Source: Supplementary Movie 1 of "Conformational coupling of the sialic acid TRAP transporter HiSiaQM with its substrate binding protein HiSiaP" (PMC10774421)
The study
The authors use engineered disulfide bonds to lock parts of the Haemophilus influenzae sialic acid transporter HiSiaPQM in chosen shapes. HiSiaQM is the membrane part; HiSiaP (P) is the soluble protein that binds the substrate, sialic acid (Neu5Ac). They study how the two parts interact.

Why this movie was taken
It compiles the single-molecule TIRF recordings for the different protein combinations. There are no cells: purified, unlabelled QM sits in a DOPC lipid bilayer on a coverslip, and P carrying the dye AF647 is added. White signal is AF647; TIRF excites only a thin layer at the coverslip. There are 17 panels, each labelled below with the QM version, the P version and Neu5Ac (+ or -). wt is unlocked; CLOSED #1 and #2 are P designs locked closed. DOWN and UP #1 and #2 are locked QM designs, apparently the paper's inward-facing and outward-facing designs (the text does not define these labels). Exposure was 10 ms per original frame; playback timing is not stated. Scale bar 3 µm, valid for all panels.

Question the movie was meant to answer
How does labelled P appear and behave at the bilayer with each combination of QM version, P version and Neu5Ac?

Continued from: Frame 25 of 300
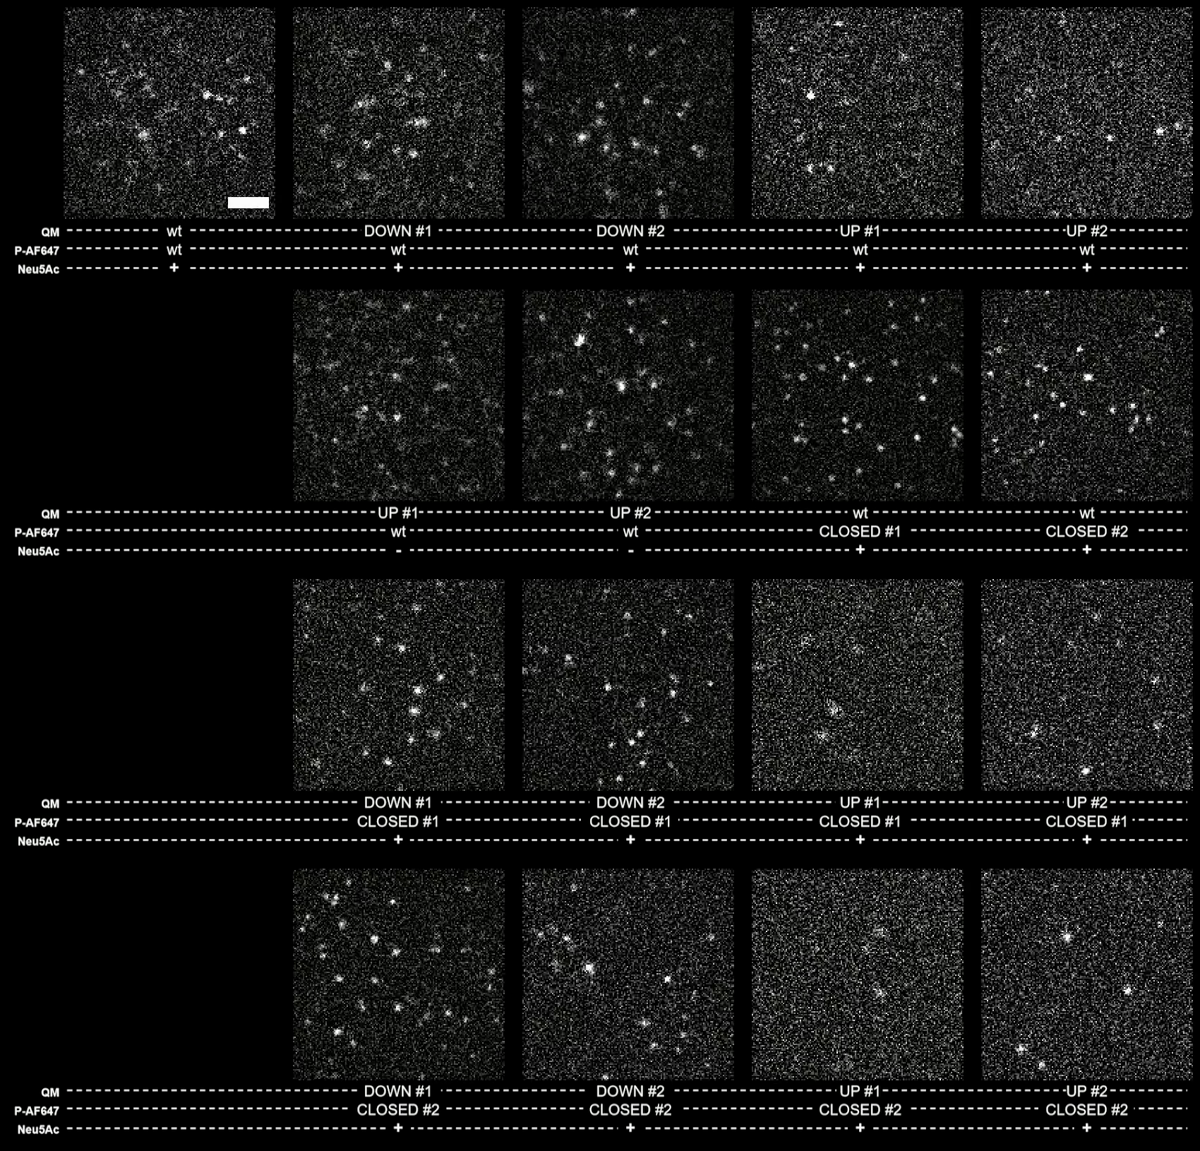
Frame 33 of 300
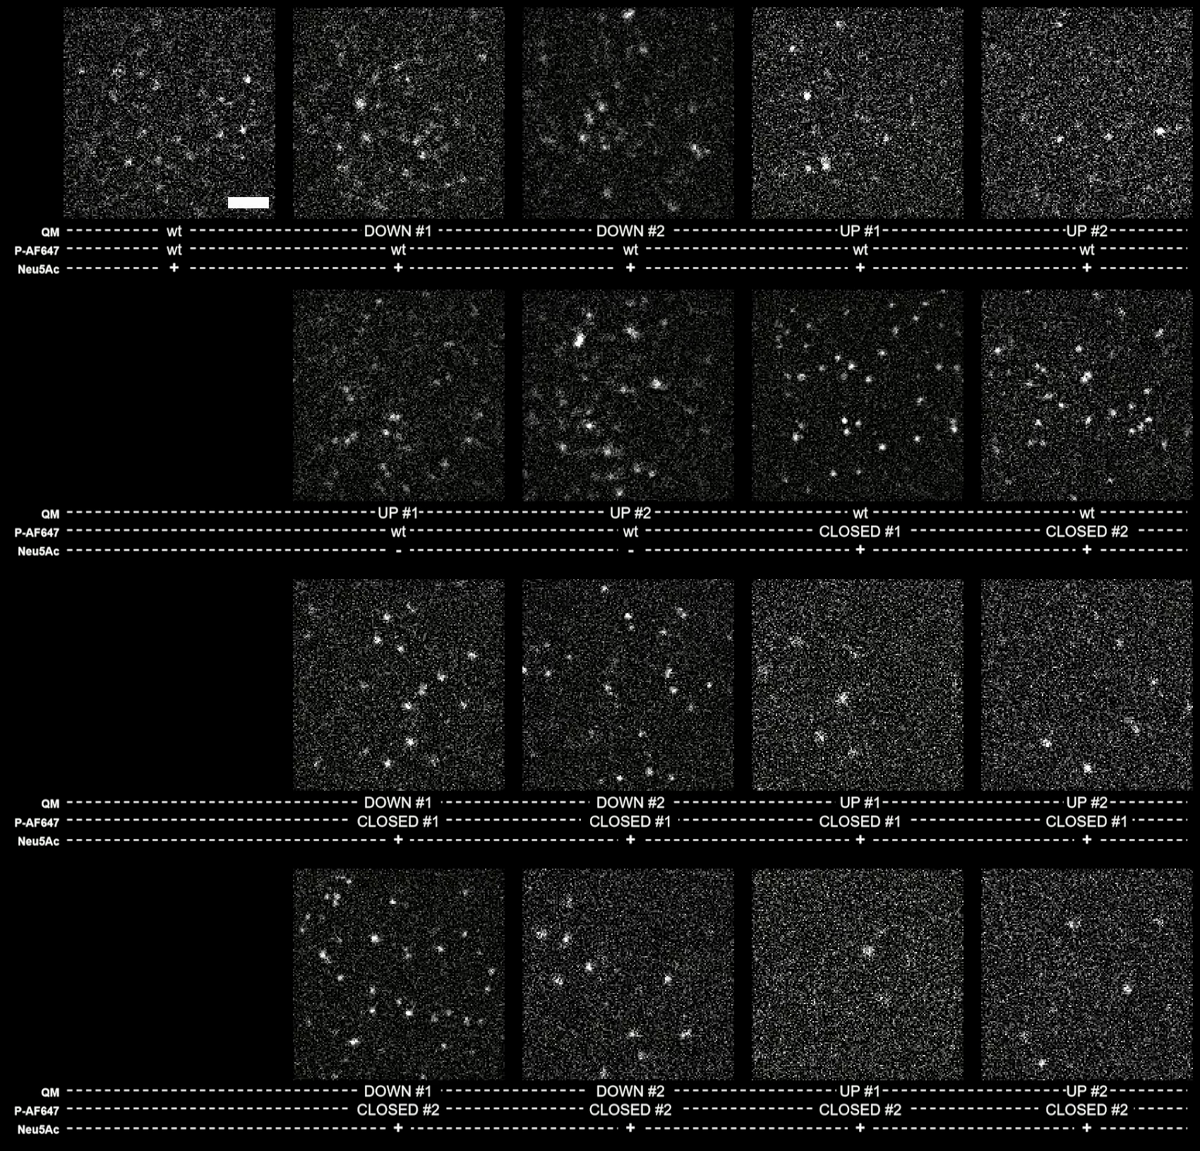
Closed P keeps exchanging over DOWN #2 while its hold on wt QM looks steadier. Over wt QM, most CLOSED #1 molecules, including the trio, have barely moved. Over DOWN #2, by contrast, a tight CLOSED #1 group near one edge largely disappears while other spots persist. Over DOWN #1, both of the bright neighbouring CLOSED #1 molecules persist; they shift by less than a micrometre and the upper one dims, which needs no release.

Over UP #2, the two CLOSED #2 molecules that had separated keep moving apart: one stays while its dimmer partner drifts more than a micrometre away, and another bright one fades after shifting slightly. The broad CLOSED #1 signals over UP #1 are of two kinds: three keep their sites, while two shift by up to a micrometre or so. Loose association with the bilayer fits the movers better than fixed adsorption.

Three sugar-loaded wt P spots over UP #2 remain fixed, still best explained by sticking. Without Neu5Ac, one bright wt P there disappears as an already visible neighbour brightens, while the large deposit persists, so turnover and probable adsorption coexist.

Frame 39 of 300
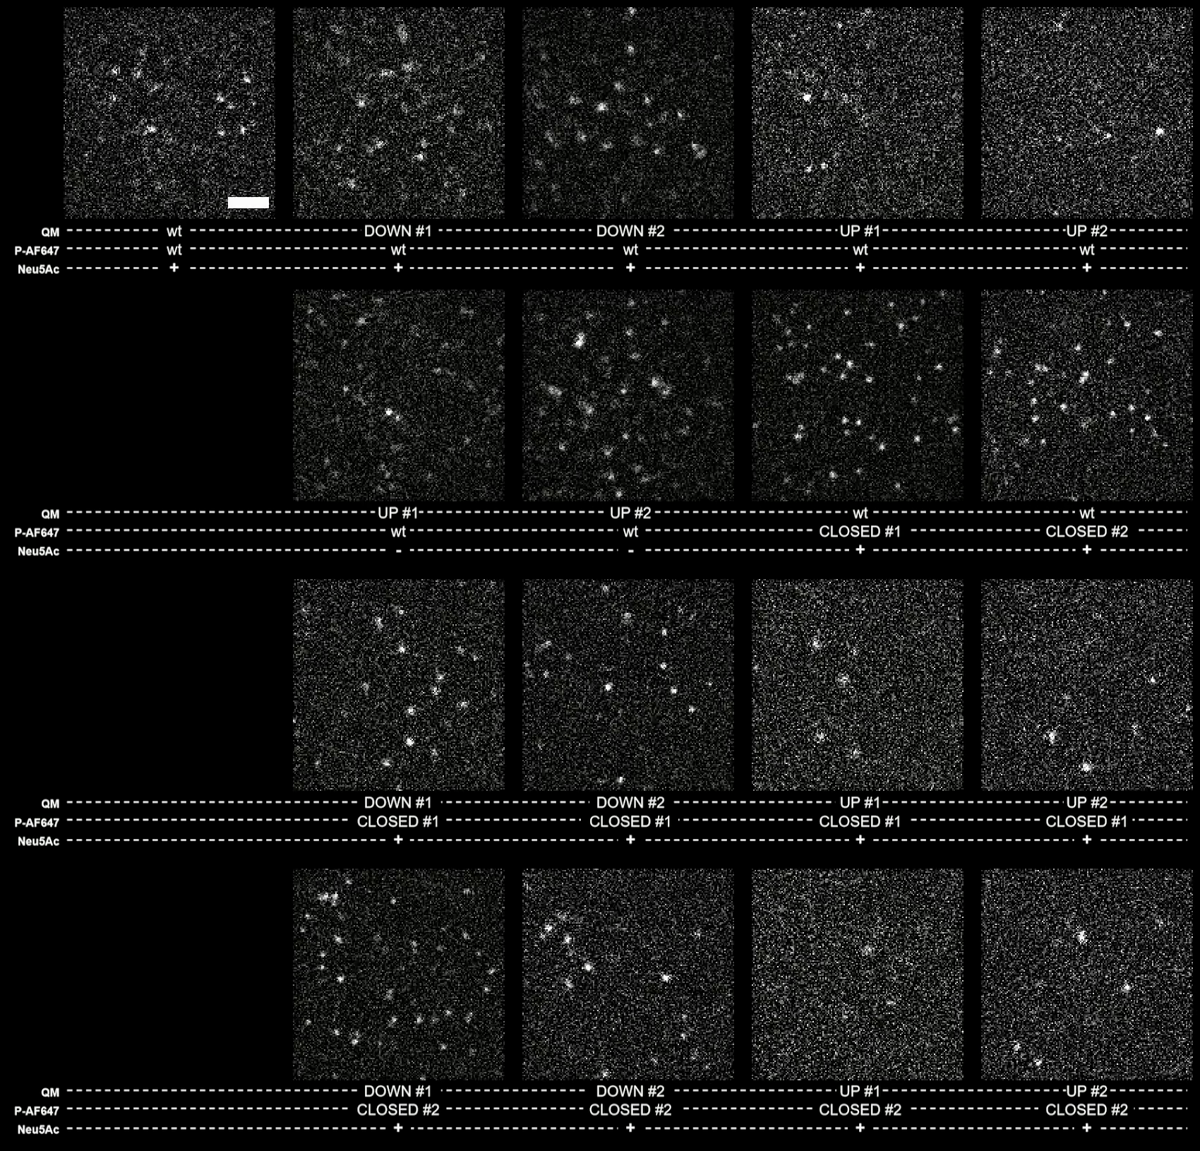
Closed P stays associated with wt and DOWN QM while individual contacts continue to change. Most CLOSED spots over wt QM hold their places. Over DOWN #1, a bright CLOSED #1 and a bright CLOSED #2 disappear while several neighbours stay, which fits release but also bleaching or blinking.

With Neu5Ac, unlocked P on unlocked QM includes several dim molecules that remain on one side of the field while others appear elsewhere. Some contacts with the native pair are therefore probably more than passing visits.

Over UP QM, the rare closed P signals also last. All four CLOSED #1 signals on UP #2 recur with little displacement, and a broad CLOSED #2 signal brightens about a micrometre from its former place. Slow association with the bilayer fits, so scarcity still distinguishes UP better than duration does.

All three fixed sugar-loaded wt P spots over UP #2 are still there, one of them flickering in brightness, so sticking remains the simplest reading. Without Neu5Ac, the UP #2 deposit persists amid continuing turnover.

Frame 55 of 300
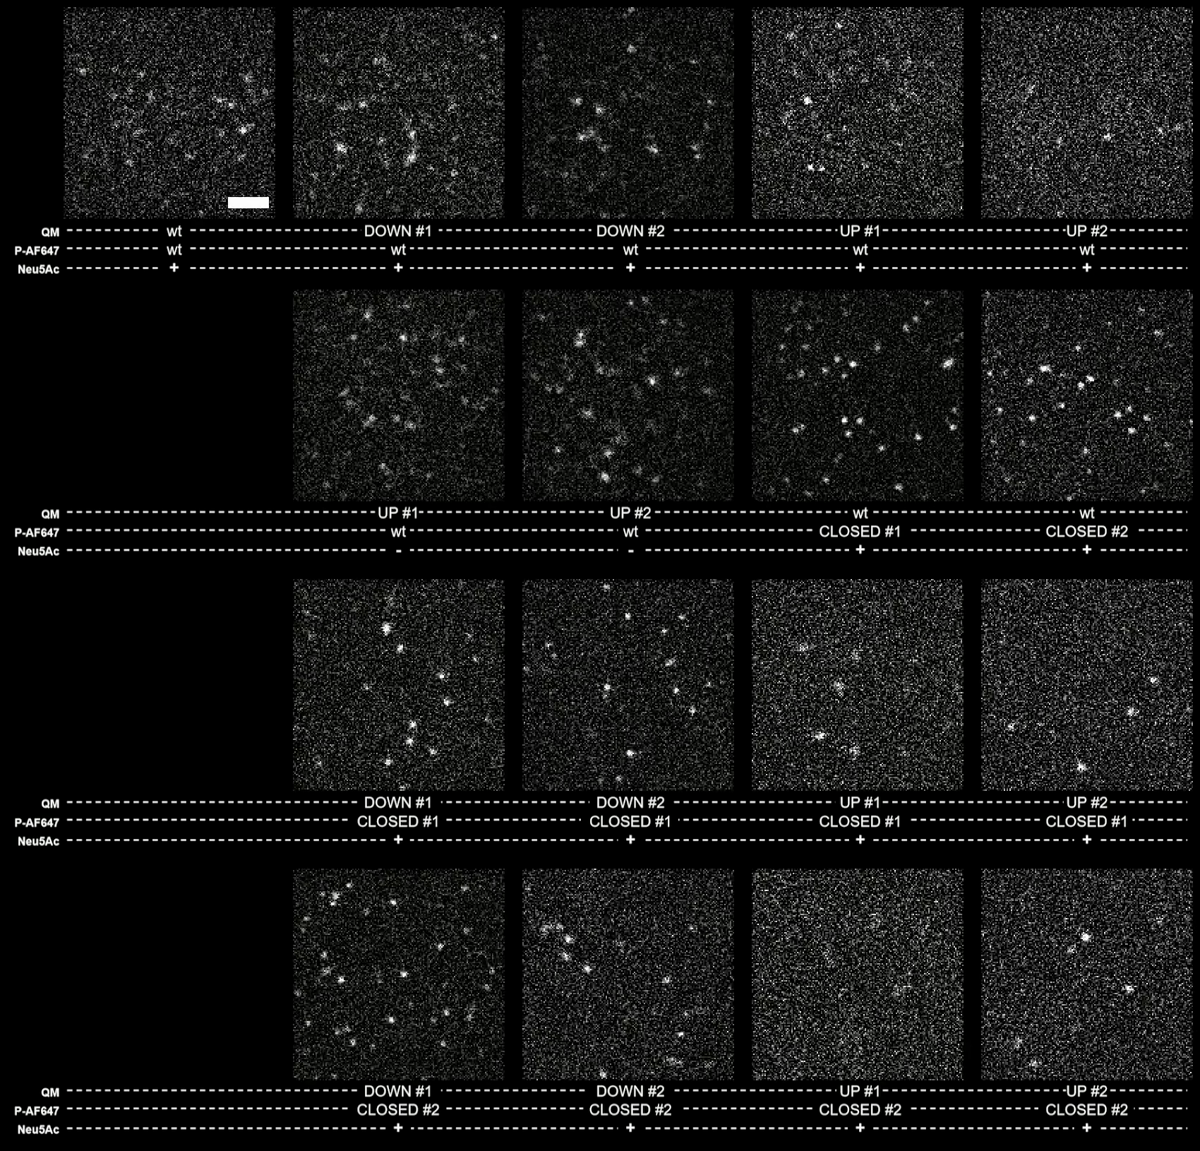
Closed P still occupies wt QM steadily, while open P over UP #1 mostly comes and goes. Both tight CLOSED #1 groups on wt QM hold their places. Over UP #1 without Neu5Ac, one bright wt P signal vanishes and another appears elsewhere and is lost soon after. Several compact spots end the interval there, so P frequently reaches that surface but seldom stays long.

Over DOWN #2, a compact CLOSED #1 spot stands where none was before, which fits new binding or a short move, and the bright CLOSED #2 molecule dims in place. Over UP #1, by contrast, CLOSED #2 loses its one clear signal, which had not moved since the first frame, leaving faint haze. Release, bleaching or blinking could all cause that loss, but no comparably clear signal replaces it.

Sugar-loaded wt P leaves a third spot fixed over UP #1, probably adsorbed, but its close pair narrows from about 1.2 to 0.8 µm, so at least one member is mobile. The UP #2 deposit without Neu5Ac dims but remains, as a multi-dye aggregate losing or bleaching molecules would.

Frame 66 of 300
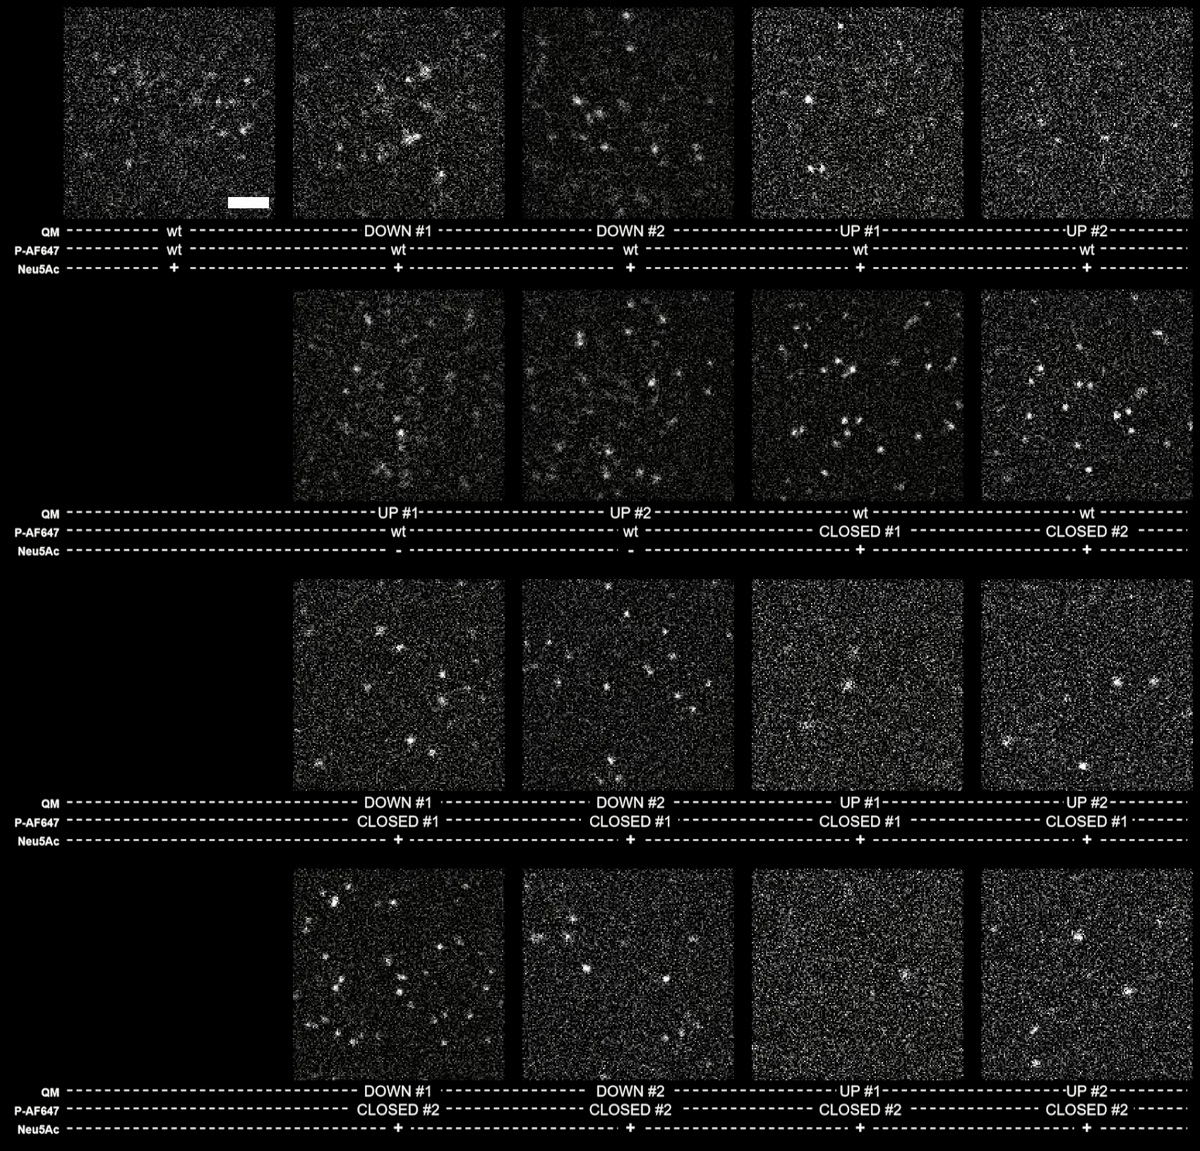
Open P can sometimes be held over UP QM for longer than I allowed. Without Neu5Ac, a bright wt P signal appears over UP #1 midway through this interval and stays at nearly the same site to the end, while surrounding signals turn over. That tempers my "seldom stays long", although docking and temporary adsorption would look alike.

Sugar-loaded wt P also gains ground over DOWN #1: one compact molecule arrives and remains, and an elongated bright patch forms near an earlier busy site, perhaps several P molecules close together. Over UP #2 it loses its brightest spot, fixed since the first frame, within about two frames, as bleaching or release of a stuck molecule or small cluster would look.

Closed P is held about equally by CLOSED #1 on wt QM and CLOSED #2 on DOWN #1, where roughly three quarters of the spots keep their sites. Over DOWN #1, CLOSED #1 loses several spots but keeps others, consistent with release or bleaching. Over UP #2, one CLOSED #1 signal appears to drift about two micrometres, more like mobile bilayer association than glass adsorption. CLOSED #2 over UP #1 regains only one weak signal, so closed P is still scarce there.

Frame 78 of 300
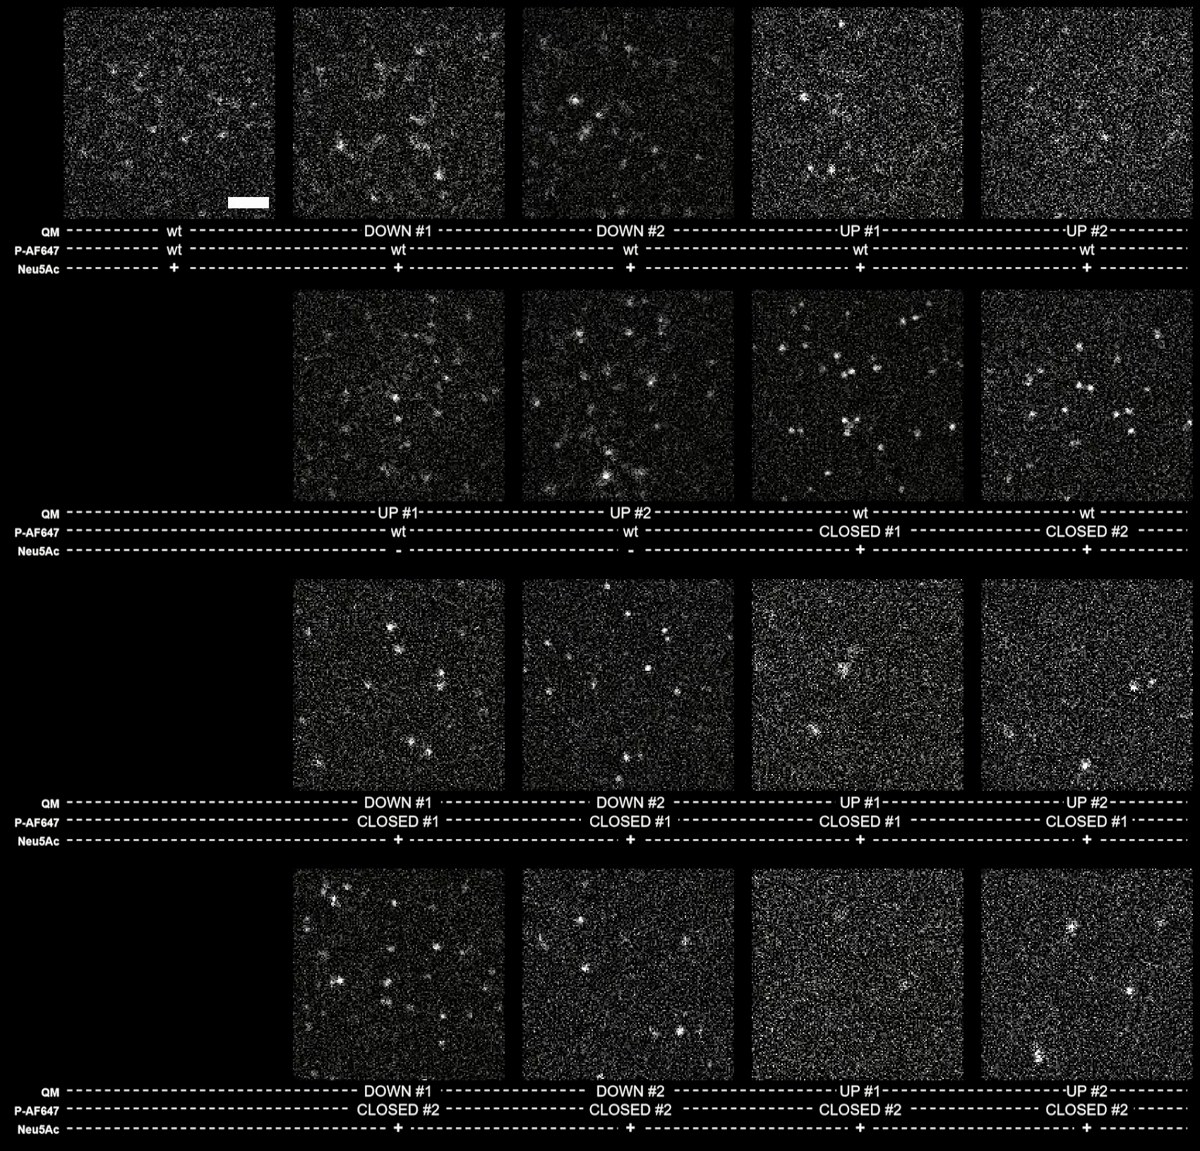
Some of the rare P molecules over UP QM are being carried along the bilayer rather than held on glass. The close pair of sugar-loaded wt P over UP #1 gradually separates from about 0.9 to 1.6 µm, one member moving while the other stays. Over UP #2, two CLOSED #1 signals end much closer together while a third stays put. Attachment to diffusing QM or loose contact with lipid could both explain this mobility.

Closed P holds its sites about as well on DOWN as on wt QM, roughly three in five over this interval. Over DOWN #2, one bright CLOSED #2 is lost early and another strengthens at a dimly occupied site, consistent with turnover, bleaching or blinking. Sugar-loaded wt P over DOWN #1 loses its elongated patch but keeps one compact molecule, so that grouping was transient.

Without Neu5Ac, several wt P spots hold their sites over UP #2. Over UP #1, the held spot fades early and others later appear nearby, which suggests a recurrent contact site rather than one long stay.

